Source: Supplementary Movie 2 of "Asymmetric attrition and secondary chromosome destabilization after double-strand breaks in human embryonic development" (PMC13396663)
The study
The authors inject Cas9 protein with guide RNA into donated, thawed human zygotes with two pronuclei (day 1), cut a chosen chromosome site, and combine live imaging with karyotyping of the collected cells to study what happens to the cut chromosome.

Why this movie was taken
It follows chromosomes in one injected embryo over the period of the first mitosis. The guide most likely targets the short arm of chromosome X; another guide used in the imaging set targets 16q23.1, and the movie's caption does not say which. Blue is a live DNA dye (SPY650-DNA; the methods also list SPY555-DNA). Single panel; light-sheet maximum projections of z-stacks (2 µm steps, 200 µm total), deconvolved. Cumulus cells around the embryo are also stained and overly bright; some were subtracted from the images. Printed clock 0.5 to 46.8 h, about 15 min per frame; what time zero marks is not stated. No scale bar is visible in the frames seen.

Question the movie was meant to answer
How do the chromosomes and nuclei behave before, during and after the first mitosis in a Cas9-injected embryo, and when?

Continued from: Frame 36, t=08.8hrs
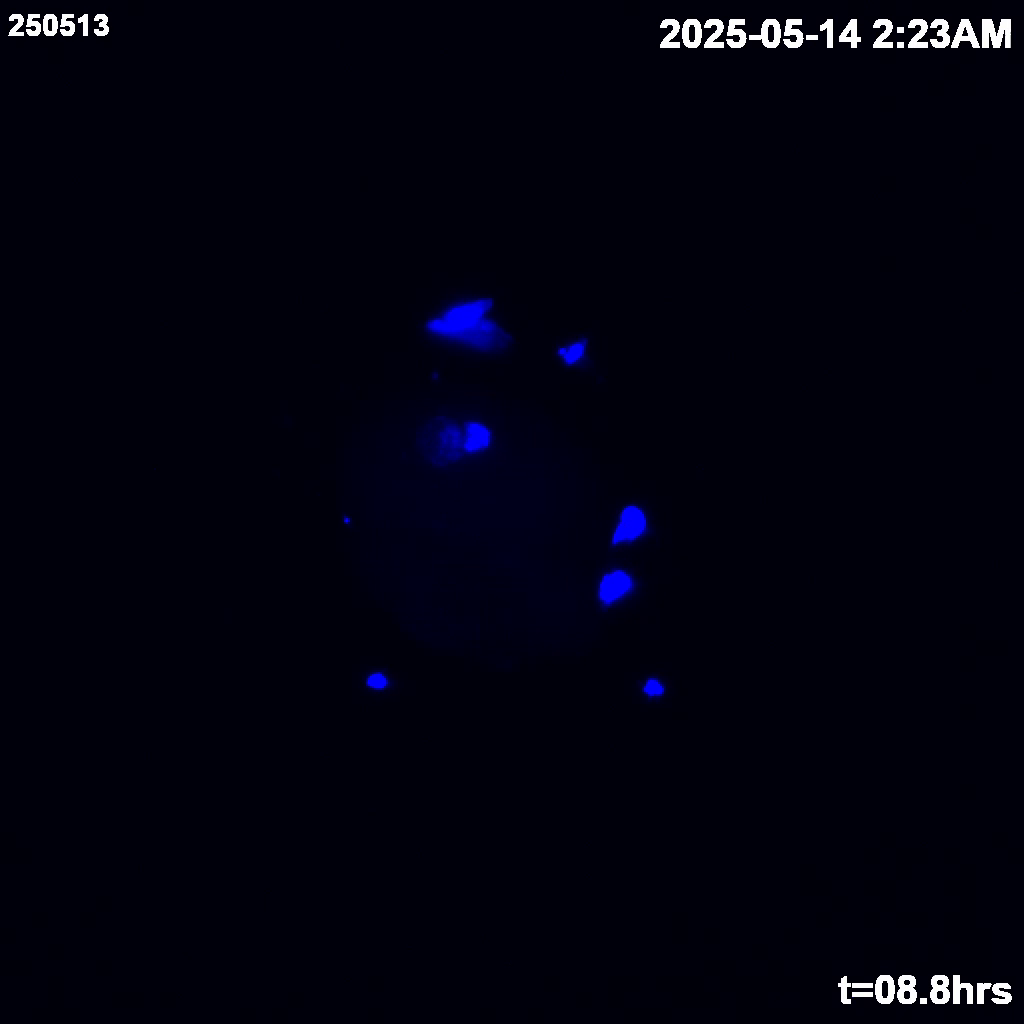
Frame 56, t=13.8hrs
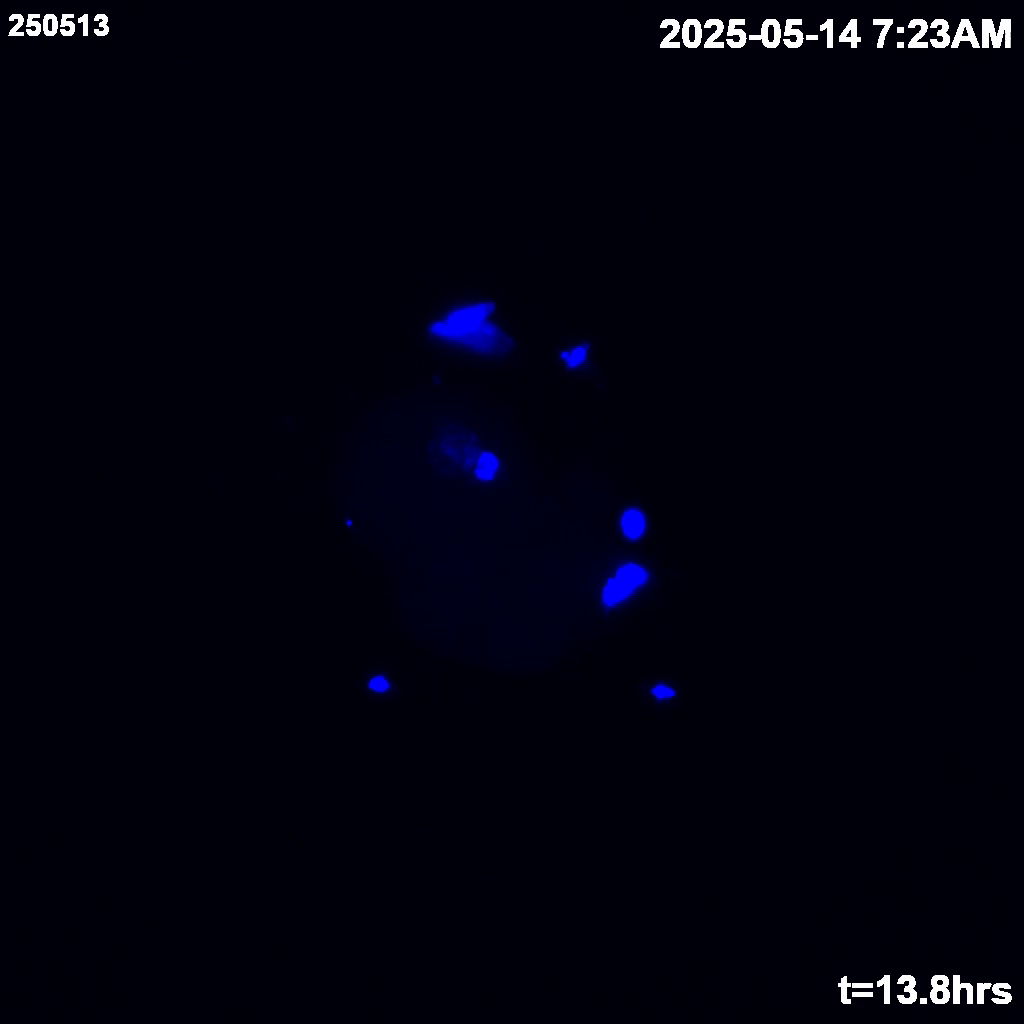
The cytoplasm is breaking into lobes while its nuclei remain in interphase. The outline is no longer one rounded mass: a shoulder bulges beside the cumulus nuclei from about t=9.5, the whole lengthens along a slant, and by t=13.8 indentations on opposite sides set off two broad lobes. No plate, separating chromosomes or daughter nuclei accompany this, so fragmentation or cortical contraction fits better than a cleavage. Without a membrane label I cannot tell detached fragments from bulges still joined to the cell. Segregation of the cut chromosome has not begun in view.

The two DNA bodies stay attached over one lobe. Their axis swings one way until about t=11.2, then back, while most cumulus nuclei hold still. The dimmer body keeps a round outline, with its chromatin along part of the rim near t=12.2 and speckled later, as in an interphase nucleus. The compact one stays dense and uniform. This still suggests an apposed pair of unequal pronuclei.

Beside the embryo, the two-lobed cumulus nucleus parts again by t=10.5; by t=13.8 one lobe has joined its neighbour, supporting separate, mobile cells rather than division.

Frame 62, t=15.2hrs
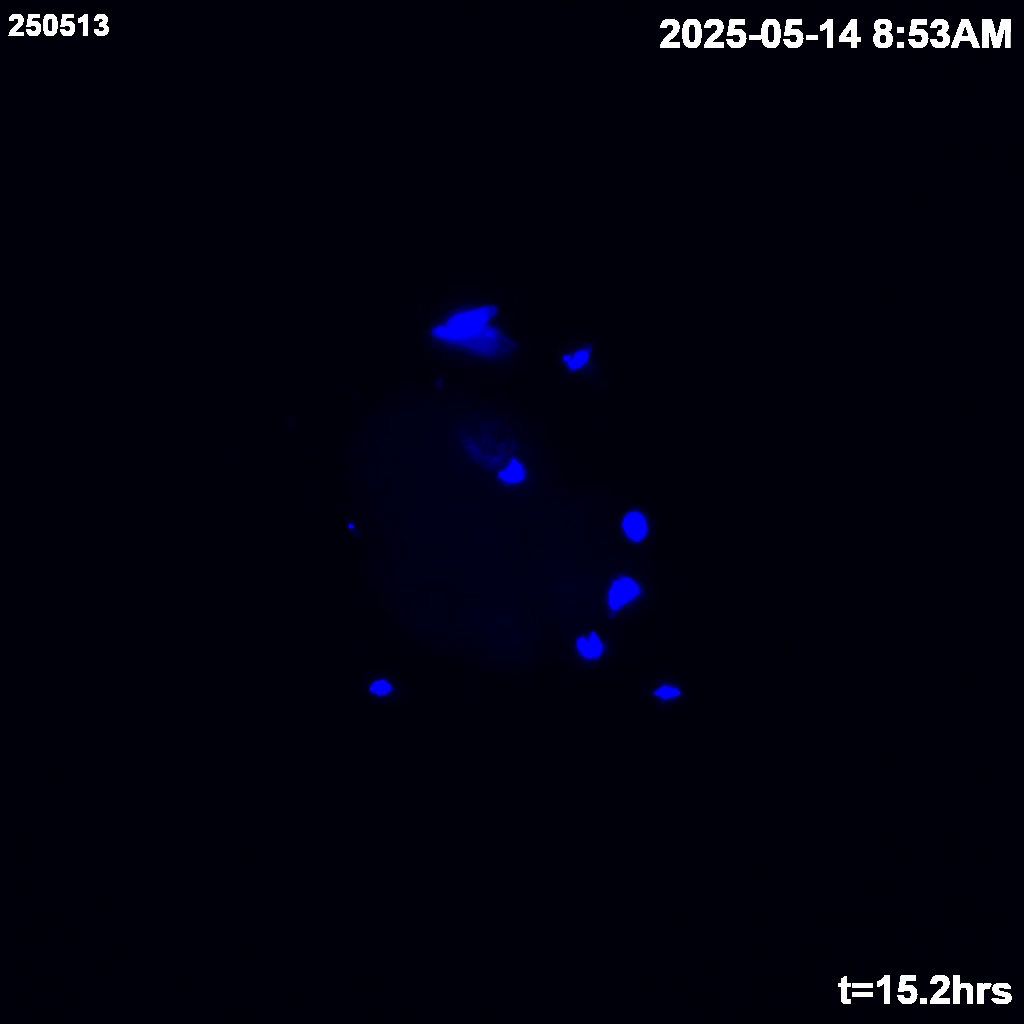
The embryo's lobes keep shifting, and its nuclei still show no sign of mitosis. The waist beside the cumulus nuclei becomes shallower by t=15.2 while another shoulder bulges there, as cytoplasmic fragments moving over one another would look. They cannot be counted in a projection.

From about t=14.0 a faint, slightly denser patch recurs in the lobe away from the DNA pair. It is broad, with no nuclear rim or clumps, so overlapping cytoplasm is more likely than a nucleus. Both DNA bodies remain in the one lobe, which suggests that the other lobes carry cytoplasm without chromosomes.

The paired bodies stay attached and drift steadily inward while most cumulus nuclei hold still, which fits slow rotation or cytoplasmic flow. The compact one becomes more angular; its partner stays speckled, as decondensed nuclear chromatin would. No piece of DNA lies apart from them.

The joined cumulus nuclei rearrange, then separate by t=14.5, again fitting overlapping, mobile cells better than mitosis.

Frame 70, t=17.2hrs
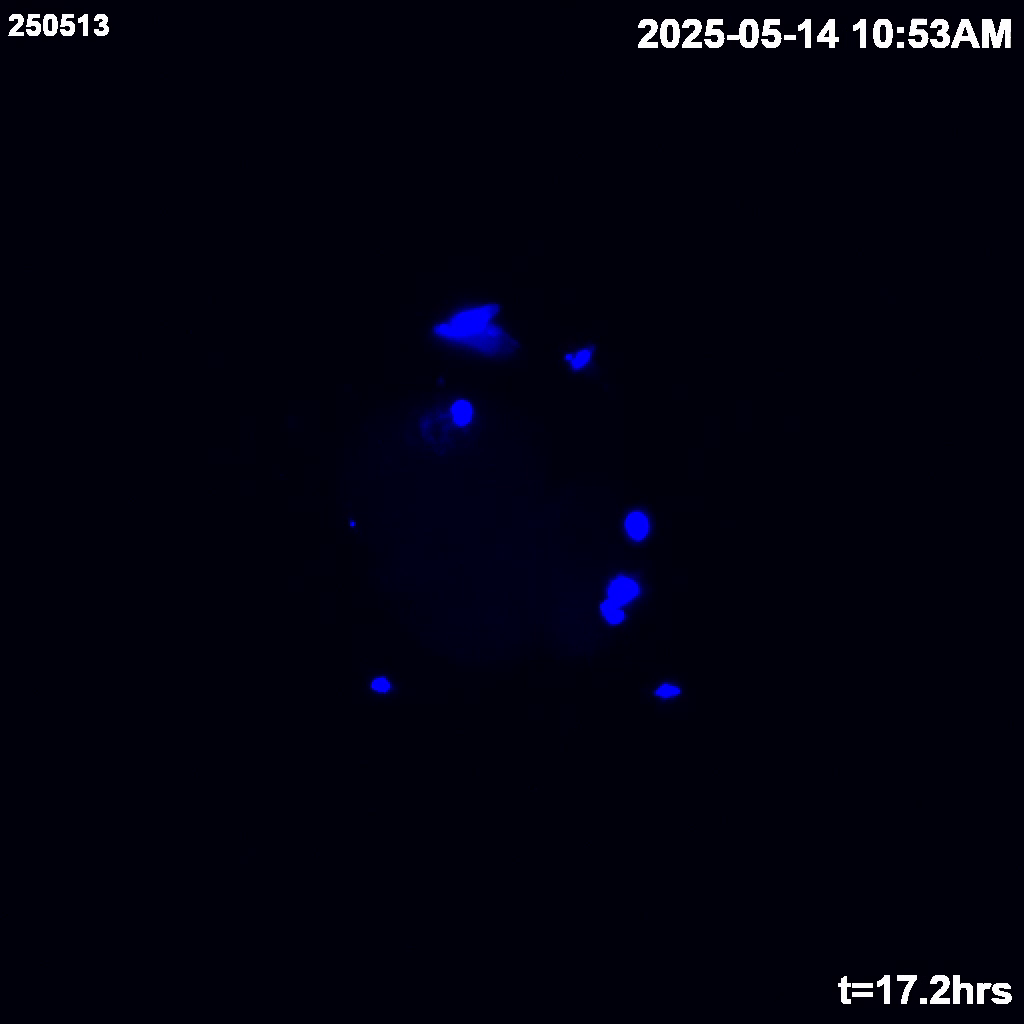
The embryo is still in interphase, with its lobes resettling and no division in view. The waist on the cumulus side is clearer again, and the shoulder there persists as a faint bulge, which suggests a cytoplasmic fragment or overlapping lobe. Without a nucleus in it, there is no reason to count it as a blastomere.

The paired DNA bodies travel together to the outer margin of their lobe. The compact one swings around its partner, moving from its inner to its outer side, while most cumulus nuclei hold still. Passive rotation of the cell would do this to two apposed pronuclei as readily as to polar bodies, so the movement does not settle what they are. The compact body rounds up again, so its earlier angular outline was probably orientation or temporary deformation rather than chromatin breaking up. Its partner stays faint and speckled, with no rods.

The denser patch in the other lobe is not clear now, which weakens the idea of a nucleus there. The cut chromosome has not yet been put to the test of a spindle.

One cumulus nucleus glides back to its neighbour, again fitting a mobile cell.

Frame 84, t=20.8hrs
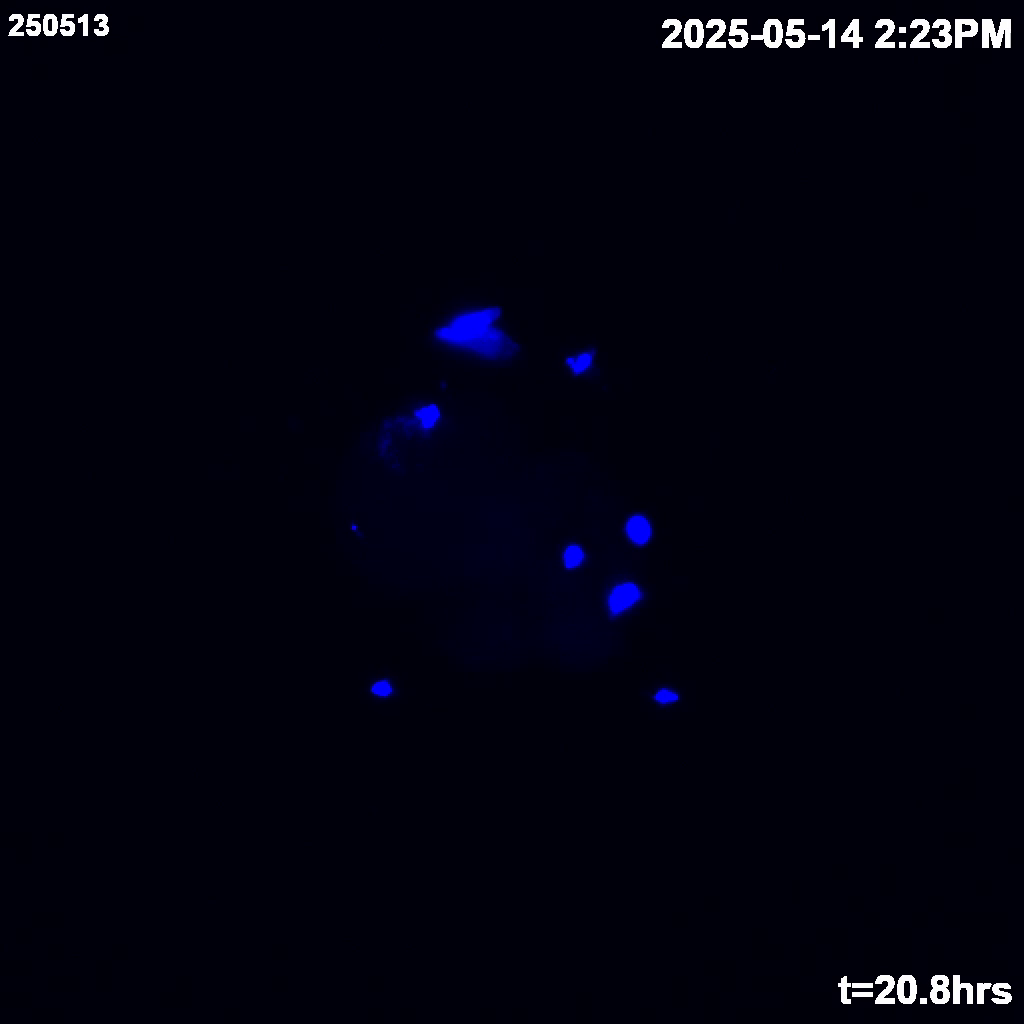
The cytoplasm is partitioning further, probably by fragmentation. The outline keeps two broad lobes through about t=19.5. From t=19.8 a cleft cuts in on the side away from the cumulus nuclei, and by t=20.8 a large rounded lobe beneath the DNA pair stands apart from one lobe facing the cumulus nuclei and one or two smaller ones at the far end. No condensed plate or daughter nuclei appear, so this partition is not a nuclear division, although lobes sliding over one another could exaggerate it.

The paired DNA bodies shift outward until about t=18.5, then partly return. By t=20.8 the dim one forms a patchy arc trailing from its partner, with slightly sharper clumps than before. A changed viewing angle on a nucleus whose chromatin lies along its rim would give the arc. The sharper clumps could be an early step of condensation, which later coarsening would support.

The mobile cumulus nucleus crosses its neighbour, detaches by t=19.5 and then lies over the embryo's edge. The DNA pair does not move in step, so this is probably a cell crawling over the zona, though a polar body inside it remains possible.

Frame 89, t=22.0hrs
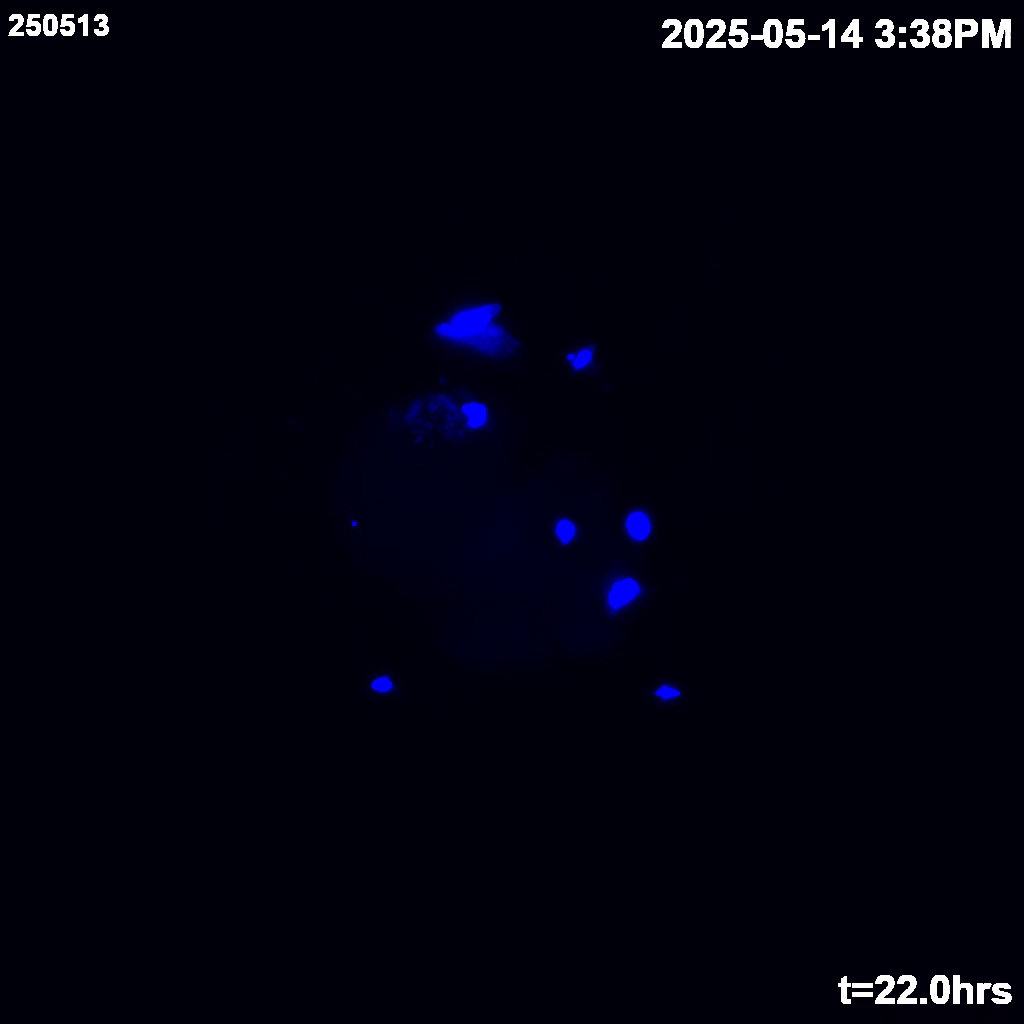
The diffuse nucleus is probably starting to condense its chromatin, while the cytoplasm stays deeply cleft. Its arc opens back into a rounded field by t=21.2 to 21.5 and becomes a granular cloud by t=22.0, with stronger contrast between grains than during the previous ten hours. Turning alone would change the outline, but coarser grains suggest early prophase; loose polar-body chromatin is still possible.

The paired bodies travel together along the margin toward the cleft between the main lobes, slowly until about t=21.2 and then faster, while most cumulus nuclei show only slight shared drift. The cleft beside the cumulus nuclei deepens over the same hour, and the smaller far lobes persist, so the large lobe holding the pair looks increasingly like the cell proper with fragments beside it.

A tiny DNA dot at the embryo's edge moves only with the cumulus nuclei, so it is probably a sperm or debris on the zona, not a lost chromosome arm. The mobile cumulus nucleus keeps moving over the embryo, beyond the shared drift.

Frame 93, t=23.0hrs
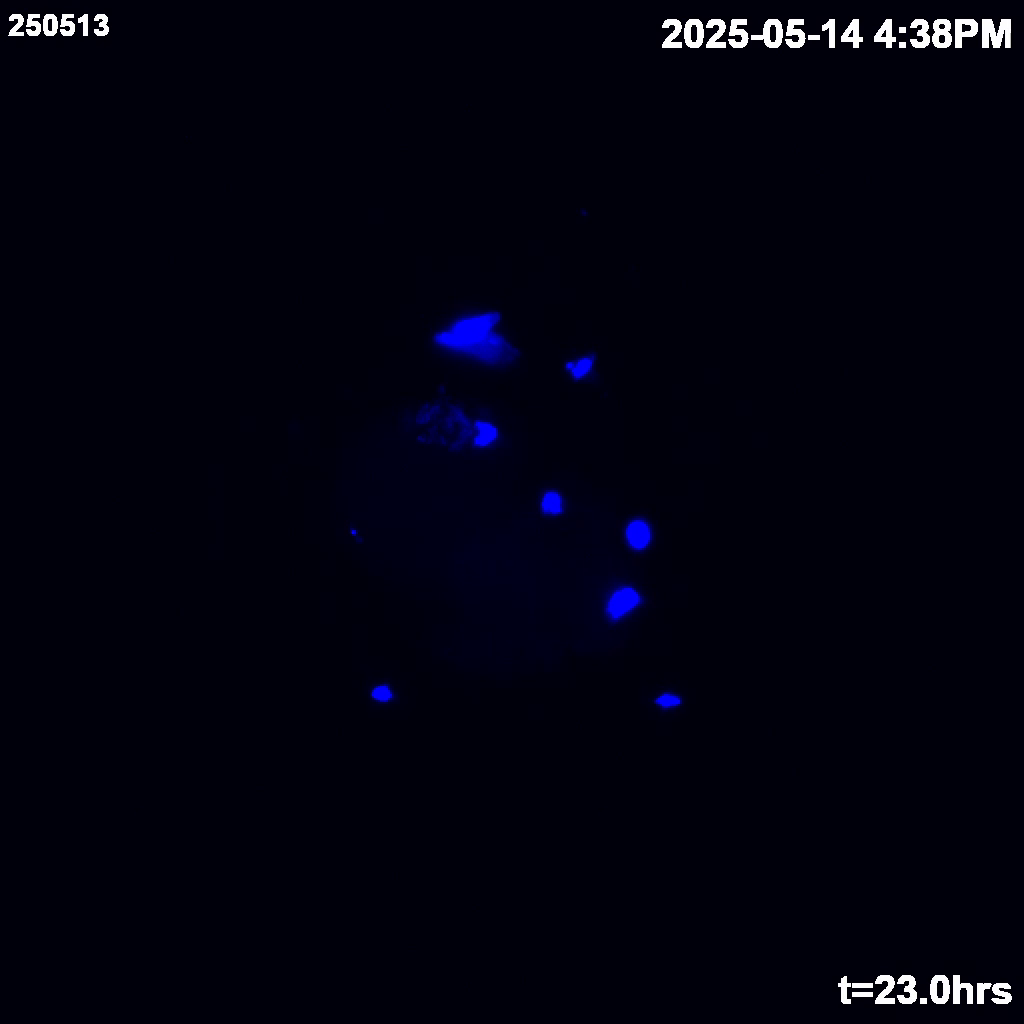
The embryo holds its cleft shape this hour, with no plate or daughter nuclei in view. The fate of the cut chromosome is still undecided, because no spindle has yet pulled on it.

The paired DNA bodies remain attached while the compact one shifts inward beyond the drift shared by the cumulus nuclei, in small steps at the start and end of the hour. Its granular partner moves less, so the pair turns slightly. The partner keeps its clumpy texture without becoming coarser, as chromatin pausing in early condensation would. The compact body becomes notched where it meets its partner, which could be a dent from contact or a changed view of a lobed nucleus.

The mobile nucleus over the embryo makes the clearest movement, heading toward the cleft between the main lobes while the shared drift runs the opposite way. It becomes briefly notched and lopsided midway, then more compact by t=23.0. A cumulus cell crawling over the zona, its nucleus deforming as it moves, fits best. A polar body carried by movements of the cytoplasm remains possible, but the notch did not produce two nuclei, which argues against division.

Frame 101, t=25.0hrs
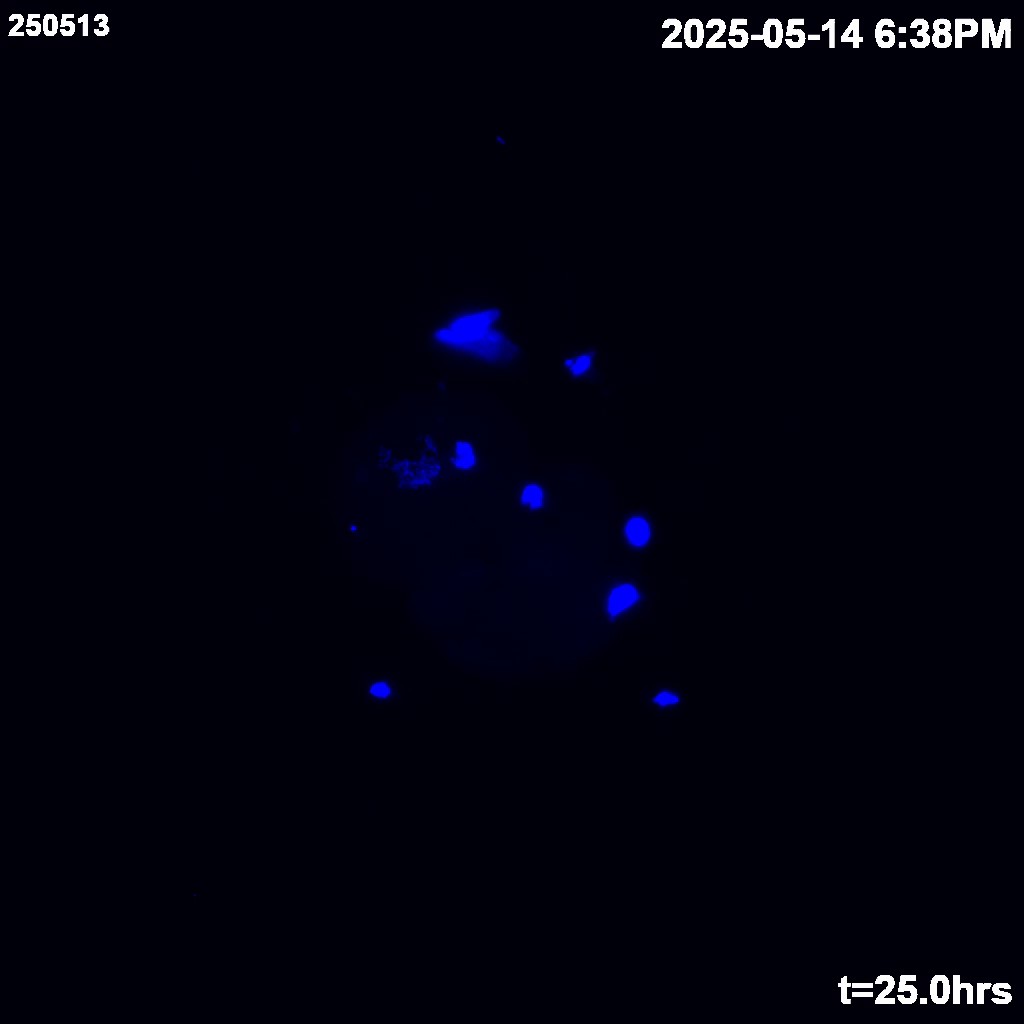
The diffuse nucleus condenses its chromatin into chromosomes, so the embryo is entering mitosis. Its cloud opens into a ring or cup by about t=24.2, then gathers by t=25.0 into sharper grains and short rods, densest on the side toward the embryo's interior. The contrast between its clumps rises steadily over these two hours. A turning body would change its outline but should not keep sharpening, so prophase of a pronucleus is the best reading. The grains cannot identify a cut chromosome arm.

A gap opens from about t=24.8 between this nucleus and its compact neighbour, which shows no rods. If the neighbour is the other pronucleus, it was already much more condensed and the two genomes are out of step; a polar body is the alternative.

Both bodies move inward while most cumulus nuclei barely drift, as a forming spindle or rotation of the cell could make them do. The cytoplasm also becomes less deeply cleft, so the large lobe rounds up around them, as cells often do on entering mitosis. The mobile nucleus continues toward the cleft.

